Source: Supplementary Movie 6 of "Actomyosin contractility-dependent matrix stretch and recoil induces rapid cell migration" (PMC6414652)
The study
The authors electrospin synthetic dextran methacrylate (DexMA) fibres into suspended matrices whose alignment and stiffness can be set separately, and film how single cells migrate in them. The fibres carry the adhesive peptide cRGD and cannot be degraded by cell proteases.

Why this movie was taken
It is part of a closer look at cell-matrix adhesions during migration. Mouse NIH3T3 fibroblasts stably expressing paxillin fused to EGFP (paxillin is a focal adhesion protein) are in an aligned matrix of intermediate stiffness (about 6 kPa), with no drug. Confocal fluorescence, 32x, one panel: matrix fibres cyan, cytoplasm magenta, paxillin white. A yellow track added by the authors marks one paxillin-containing focal adhesion. The printed clock runs from 00:00 to 00:40 over 9 frames, about 5 units apart; the unit is not stated, but is probably hours:minutes. Scale bar 50 µm.

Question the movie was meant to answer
Where is paxillin in a migrating cell, and how do the cell, its paxillin-containing adhesions and the surrounding fibres change position over time?

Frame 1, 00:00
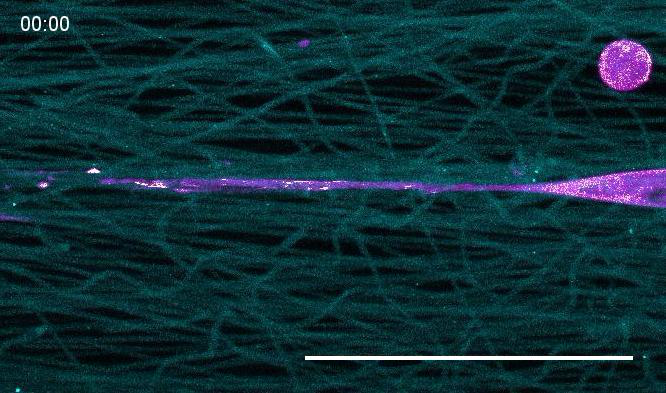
A fibroblast is strung along a suspended bed of aligned DexMA fibres, which offer cRGD for its integrins to grip but cannot be cut by its proteases. Where integrins bind, paxillin joins the cytoplasmic plaque that couples them to actin, so concentrated paxillin-EGFP reports adhesions, while fainter paxillin elsewhere is largely a soluble pool. Work on other substrates shows actomyosin pulling through such plaques. On a fixed surface the plaques tend to stay put while the cell advances, but suspended fibres can yield, so an adhesion might travel with its fibre. Following adhesions, cell and fibres together tests this.

At the start the cell is strongly polarised. A process about 70 µm long and only 1–2 µm wide runs parallel to the fibres from a tapering body that continues out of view. Paxillin is gathered into streaks along the process and patches near its far end, all elongated with the fibres, whereas the body holds only fine speckle. Grip therefore seems concentrated in the process, which is probably a trailing tail: in the study's companion film of Lifeact-expressing cells, a blunt-fronted body drags just such a thin, straight tail. One frame cannot show which way this cell moves. A nearby round cell, about 8 µm across, has speckled paxillin but no elongated plaques, consistent with a cell that is not spread on the fibres.

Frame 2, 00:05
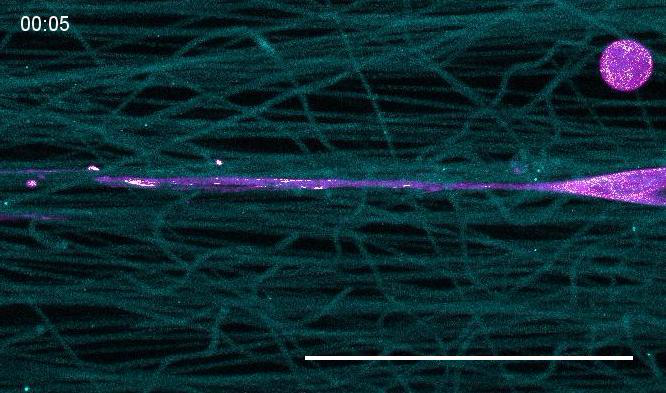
The fibroblast's body is already pulling away from its tail, and the link between them is stretching. The tapered shoulder moves about 1.7 µm away from the tail, while fibres beside it shift only 0.2–0.3 µm, so the body is moving over the matrix. The far two-thirds of the tail goes the other way: the elongated paxillin plaque just behind its tip sits about 1–1.5 µm farther from the body, the mid-tail patches and the tip about 1 µm. The stretch nearest the body hardly moves.

Fibres close to the far part of the tail shift outward by about 0.5 µm and what looks like the same bright speck near an isolated paxillin spot by about 1 µm, whereas fibres away from the cell barely move. The plaques may therefore be riding on fibres that recoil a little as their load eases, with some slip or contraction of the tail added; one interval cannot separate these. Paxillin in the body remains fine speckle. Near the tail tip, a separate thin strand appears several micrometres longer, perhaps another process, although a slight focus change could also reveal it. The round cell remains unspread.

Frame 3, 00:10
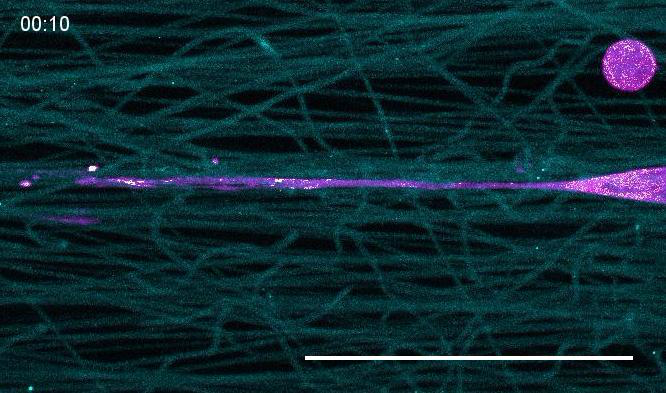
The fibroblast's body and tail keep moving apart, and the tail's far tip now lengthens beyond its plaque. The shoulder withdraws another 1.5 µm or so, against about 0.3–0.6 µm for the fibres beside it. The tip moves almost 3 µm the opposite way, while the paxillin plaque behind it shifts only about 1 µm. Membrane could be extending past the plaque by actin polymerisation, but cytoplasm spreading or coming into focus would look alike.

Mid-tail paxillin patches are not fixed either: most of the far two-thirds of the tail drifts about 1 µm away from the body, with less movement near the base. Neighbouring fibres shift by only about 0.3 µm or less, so the plaques either slip or ride on fine fibres that cannot be resolved. The isolated paxillin spot beyond the tip also shifts outward by about 1 µm, whereas another bright spot beside the tip hardly moves, so any relaxation of the matrix is local. The plaque near the tip looks more broken up, perhaps through turnover. The extra strand near the tip now appears as an isolated segment whose near end lies about 5 µm closer to the body; a fragment or a process partly out of focus could explain this.

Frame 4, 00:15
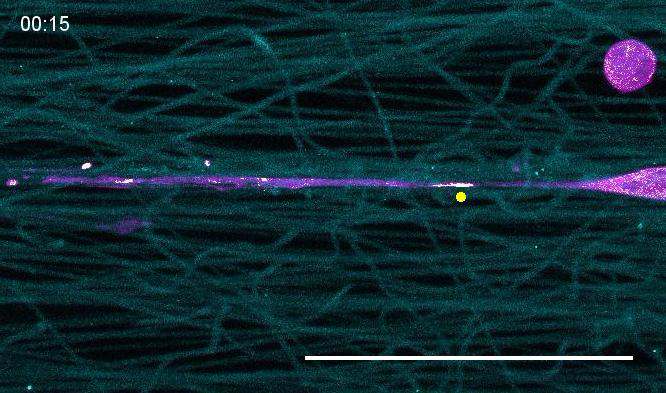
The fibroblast's neck, where tail joins body, is giving way. Just on the body side of the tail's base the cytoplasm fades almost to a gap, holding well under half of its 00:10 signal. The shoulder moves about 4 µm away, faster than before, while fibres beside it barely move. The tail goes the other way nearly as one piece, by about 2 µm at its far part and 2.5 µm near its base, so only the neck is being drawn out. Fibres close to the far half of the tail follow it by about 1 µm, against 0.3–0.6 µm farther off, so this part of the matrix is probably starting to recoil.

A dense paxillin streak about 6 µm long, parallel to the fibres, has formed at the tail's base beside the thinning neck, where only sparse specks lay at 00:10; the authors' track marks it. A small nascent adhesion may have matured: in other cells, paxillin recruitment is linked to tension on the adhesion (PMC9016114), and here the streak sits where body and tail pull apart.

The tail's far tip moves outward by about 5 µm, beyond its plaque, by extension or by cytoplasm coming into focus. The stray segment has travelled several micrometres bodyward, opposite to the tip, so it probably moves independently. The round cell stays unspread.

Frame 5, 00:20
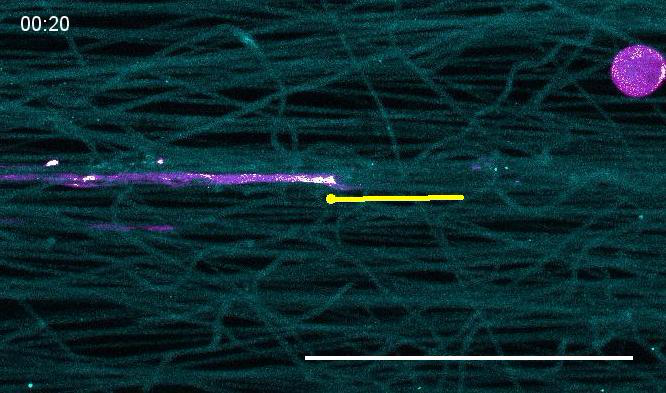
The fibroblast has torn free of its tail, and the severed tail recoils along the fibres. The thin neck is gone and the body has left the view, having moved at least 10 µm onward in one interval. The tracked adhesion, its paxillin still concentrated, jumps about 20 µm the other way and now sits at the tail's blunt broken end. Fibroblasts elsewhere are known for abrupt retraction of a narrow trailing edge (PMC10881163); here the tail stays behind on the matrix, as in the study's companion Lifeact film.

The plaque near the far end and the isolated spots beside the tail shift only 5–7 µm the same way, so the tail itself shortens by nearly a third, from about 52 to 37 µm between that plaque and the broken end. Fibres close to the far half of the tail spring back by about 4–5 µm, and specks in the matrix beside the old neck by about 6 µm, while most fibres farther off shift around 1 µm or less. Locally stretched matrix therefore recoiled with its adhesions. The tracked adhesion's extra travel probably reflects elastic shortening of the tail and sliding, though a fine unresolved fibre could have carried it. The round cell shifts about 1 µm the way the body went, as fibres on that side move slightly with it.

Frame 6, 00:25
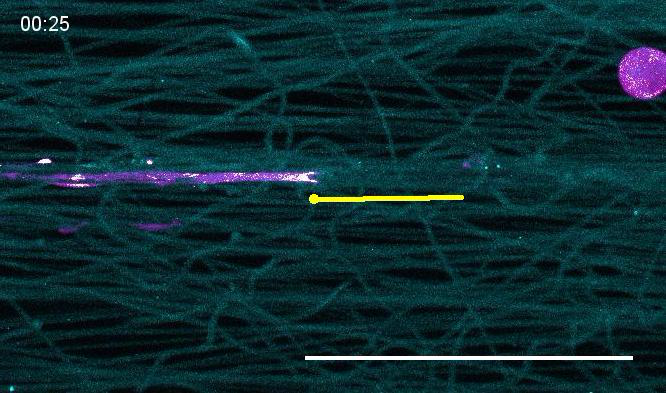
The severed tail is now retracting slowly: the fast elastic phase of its recoil is spent. The tracked adhesion moves another 2.6 µm toward the tail's far end, against about 20 µm in the previous interval. Paxillin remains concentrated there while the broken end squares off into two short prongs and its trailing wisp disappears, suggesting that it still grips fibres at its corners as it is drawn in, by residual actomyosin or remaining elastic strain.

The plaque near the far end and the isolated spots shift the same way by 1.4–1.8 µm. Many fibres across the field shift 0.5–1 µm and those beside the tail up to about 2 µm, so much of this motion is the matrix carrying the tail. The broken end moves farther, leaving the tail 1–2 µm shorter. A fibre beside the broken end, already slightly bowed at 00:20, now rises into a clear arch, possibly slack or buckled as the matrix there shortens.

A faint cytoplasmic scrap near the old neck, present since the start of the movie and so not left by the rupture, shifts with its neighbouring specks and seems attached to the matrix. The stray strand now shows as two pieces, perhaps because of focus. The round cell stays unspread.

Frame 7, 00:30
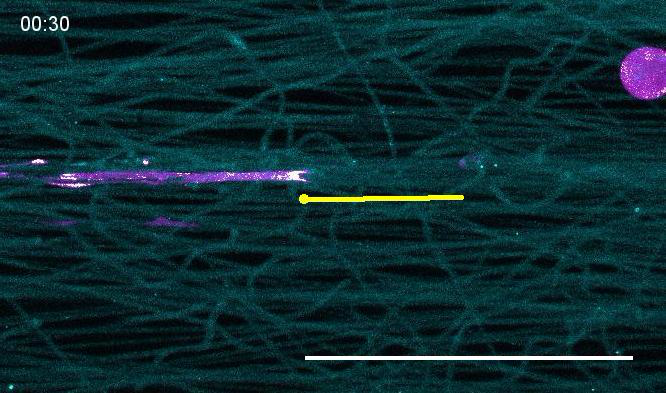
The severed tail keeps sliding away from the old neck, still slowing, and now moves as one piece instead of shortening from its broken end. The tracked adhesion advances about 1.5 µm, against 2.6 µm before, and the rest of the tail, including the plaque near its far end, moves 1.2–1.5 µm the same way, so little net shortening remains. Isolated paxillin spots, the scrap beside the old neck and nearby fibre features shift only about 0.5–1 µm. The matrix therefore carries part of the motion; the rest implies slip along fibres or fine fibres moving unseen with the tail.

Paxillin stays dense at the forked broken end, though its dense area is somewhat smaller than just after the rupture, so loss of the link to the body has not dissolved this adhesion; it probably remains engaged. The arched fibre beside it rises higher, consistent with slack or buckling. Beyond the far plaque, cytoplasm thins almost to a gap, perhaps a narrowing neck or a focus change. The two pieces of the stray strand move apart; the round cell stays unspread.

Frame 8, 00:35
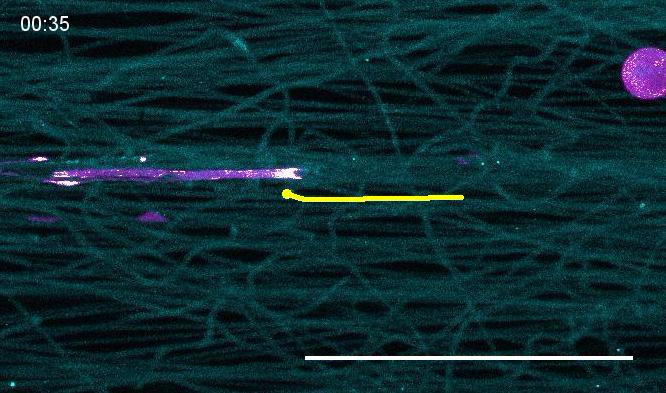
The severed tail is now creeping along the fibres, and the adhesion at its broken end becomes denser instead of disassembling. The broken edge and the centre of the bright patch both move about 1 µm away from the old neck; the track's longer step, about 2.5 µm, overstates the motion. The area of densest paxillin grows from about 2 to nearly 4 µm², regaining what it had lost since the rupture, while the patch as a whole stays about 5 µm long. Renewed paxillin recruitment under residual pull is plausible; merging of small neighbouring spots or a better focus is another possibility.

The plaques near the far end move 0.5–1 µm the same way, while most fibre crossings and the old neck's specks barely shift that way. The matrix therefore carries less of the motion now, favouring slip or adhesion treadmilling, although a fine fibre could still travel with the tail. The arched fibre is smaller and fainter, perhaps straightening or leaving focus.

Beyond the far plaques, cytoplasm fades further, and the neck scrap also dims. One stray piece compacts from about 7 to 4–5 µm, possibly retracting; the other moves farther from the old neck. The round cell remains unspread.

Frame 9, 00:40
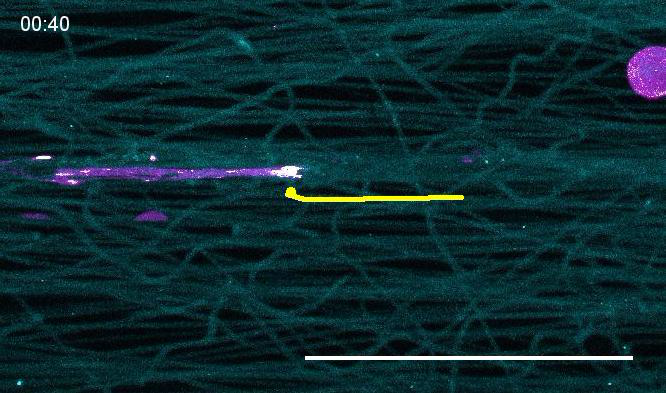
The severed tail has almost come to rest on its fibres, while the adhesion at its broken end survives. The authors' track steps back about 0.7 µm toward the old neck, but most fibre crossings, matrix specks and the round cell shift about 0.5–1 µm the same way. The bright patch and the broken edge hardly move in the field, so the backward step is shared movement or stage drift, not renewed pull, and only slight slip or retraction away from the old neck may remain.

Paxillin stays dense at the fork, changing little in size, consistent with a persistent adhesion near force balance. The plaque near the far end looks less intense, perhaps through turnover or a focus change. The arched fibre can no longer be made out; two crossing fibres beside the broken end now form an inverted V, so slack in this part of the matrix has been taken up or has moved out of focus. One stray piece moves about 1 µm away from the old neck against the drift, supporting independent movement. The round cell remains unspread.

Overall, the adhesion moved mostly in one fast recoil followed by decaying creep, keeping concentrated paxillin throughout.

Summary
A fibroblast on suspended aligned fibres tears free of its own trailing tail, and the tail recoils with adhesions that paxillin still marks. From 00:00 to 00:15 the body withdrew about 7 µm while the tail, some 70 µm long, crept the other way. The neck between them thinned almost to a gap by 00:15, when a dense adhesion had formed beside it. Between 00:15 and 00:20 the neck broke and the body left the field, moving onward. The adhesion jumped about 20 µm away from it. The tail shortened by nearly a third, while its far plaque, fibres close beside it and specks near the old neck sprang back 4–7 µm. Fast recoil then decayed into creep (2.6 µm by 00:25, 1.5 µm by 00:30) and near rest by 00:40, with paxillin still concentrated at the broken end. Stored tension in the tail and stretched fibres therefore probably drove most of the displacement, with slower contraction or relaxation afterwards.

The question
The movie answers this partly. Paxillin lies in streaks elongated with the fibres along the tail (00:00–00:10), as fine speckle in the body and round cell, and later most densely at the tail's broken end (00:20–00:40). Body and tail adhesions move in opposite directions: the body onward, the tracked adhesion about 26 µm backward, mainly by 00:20. Visible matrix beside the tail and old neck follows by only about 7–8 µm and fibres farther off generally by less, so adhesions neither stay fixed nor simply ride the visible matrix. The movie does not settle whether the tracked adhesion slides or travels with an unresolved fibre. The body's fate is out of view, and with five-unit sampling the rupture itself is unseen.

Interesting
First, the adhesion at the broken end survives loss of the body; its densest area shrinks until 00:30 and recovers by 00:35. It may stay loaded by residual contraction, or small plaques may be swept together. I am fairly sure it persists, unsure why. Photobleaching paxillin and a vinculin tension sensor, with or without a myosin inhibitor, would separate these.

Second, a strip of matrix along the tail and old neck recoils backward and stays there, while the round cell drifts about 4 µm the way the body went. Fibres behind and ahead of a pulling cell could relax in opposite directions. I am moderately sure of the strip and unsure of the round cell, which at times moves against its neighbouring fibres. Fibre-bound beads and a cell-free reference after lysis would map this.

Third, before the rupture the tail's far tip moved about 9 µm outward, well beyond its plaque. That is odd for a trailing end: it could be a protrusion or cytoplasm coming into focus. I am unsure. A membrane label and full z-stacks would decide.

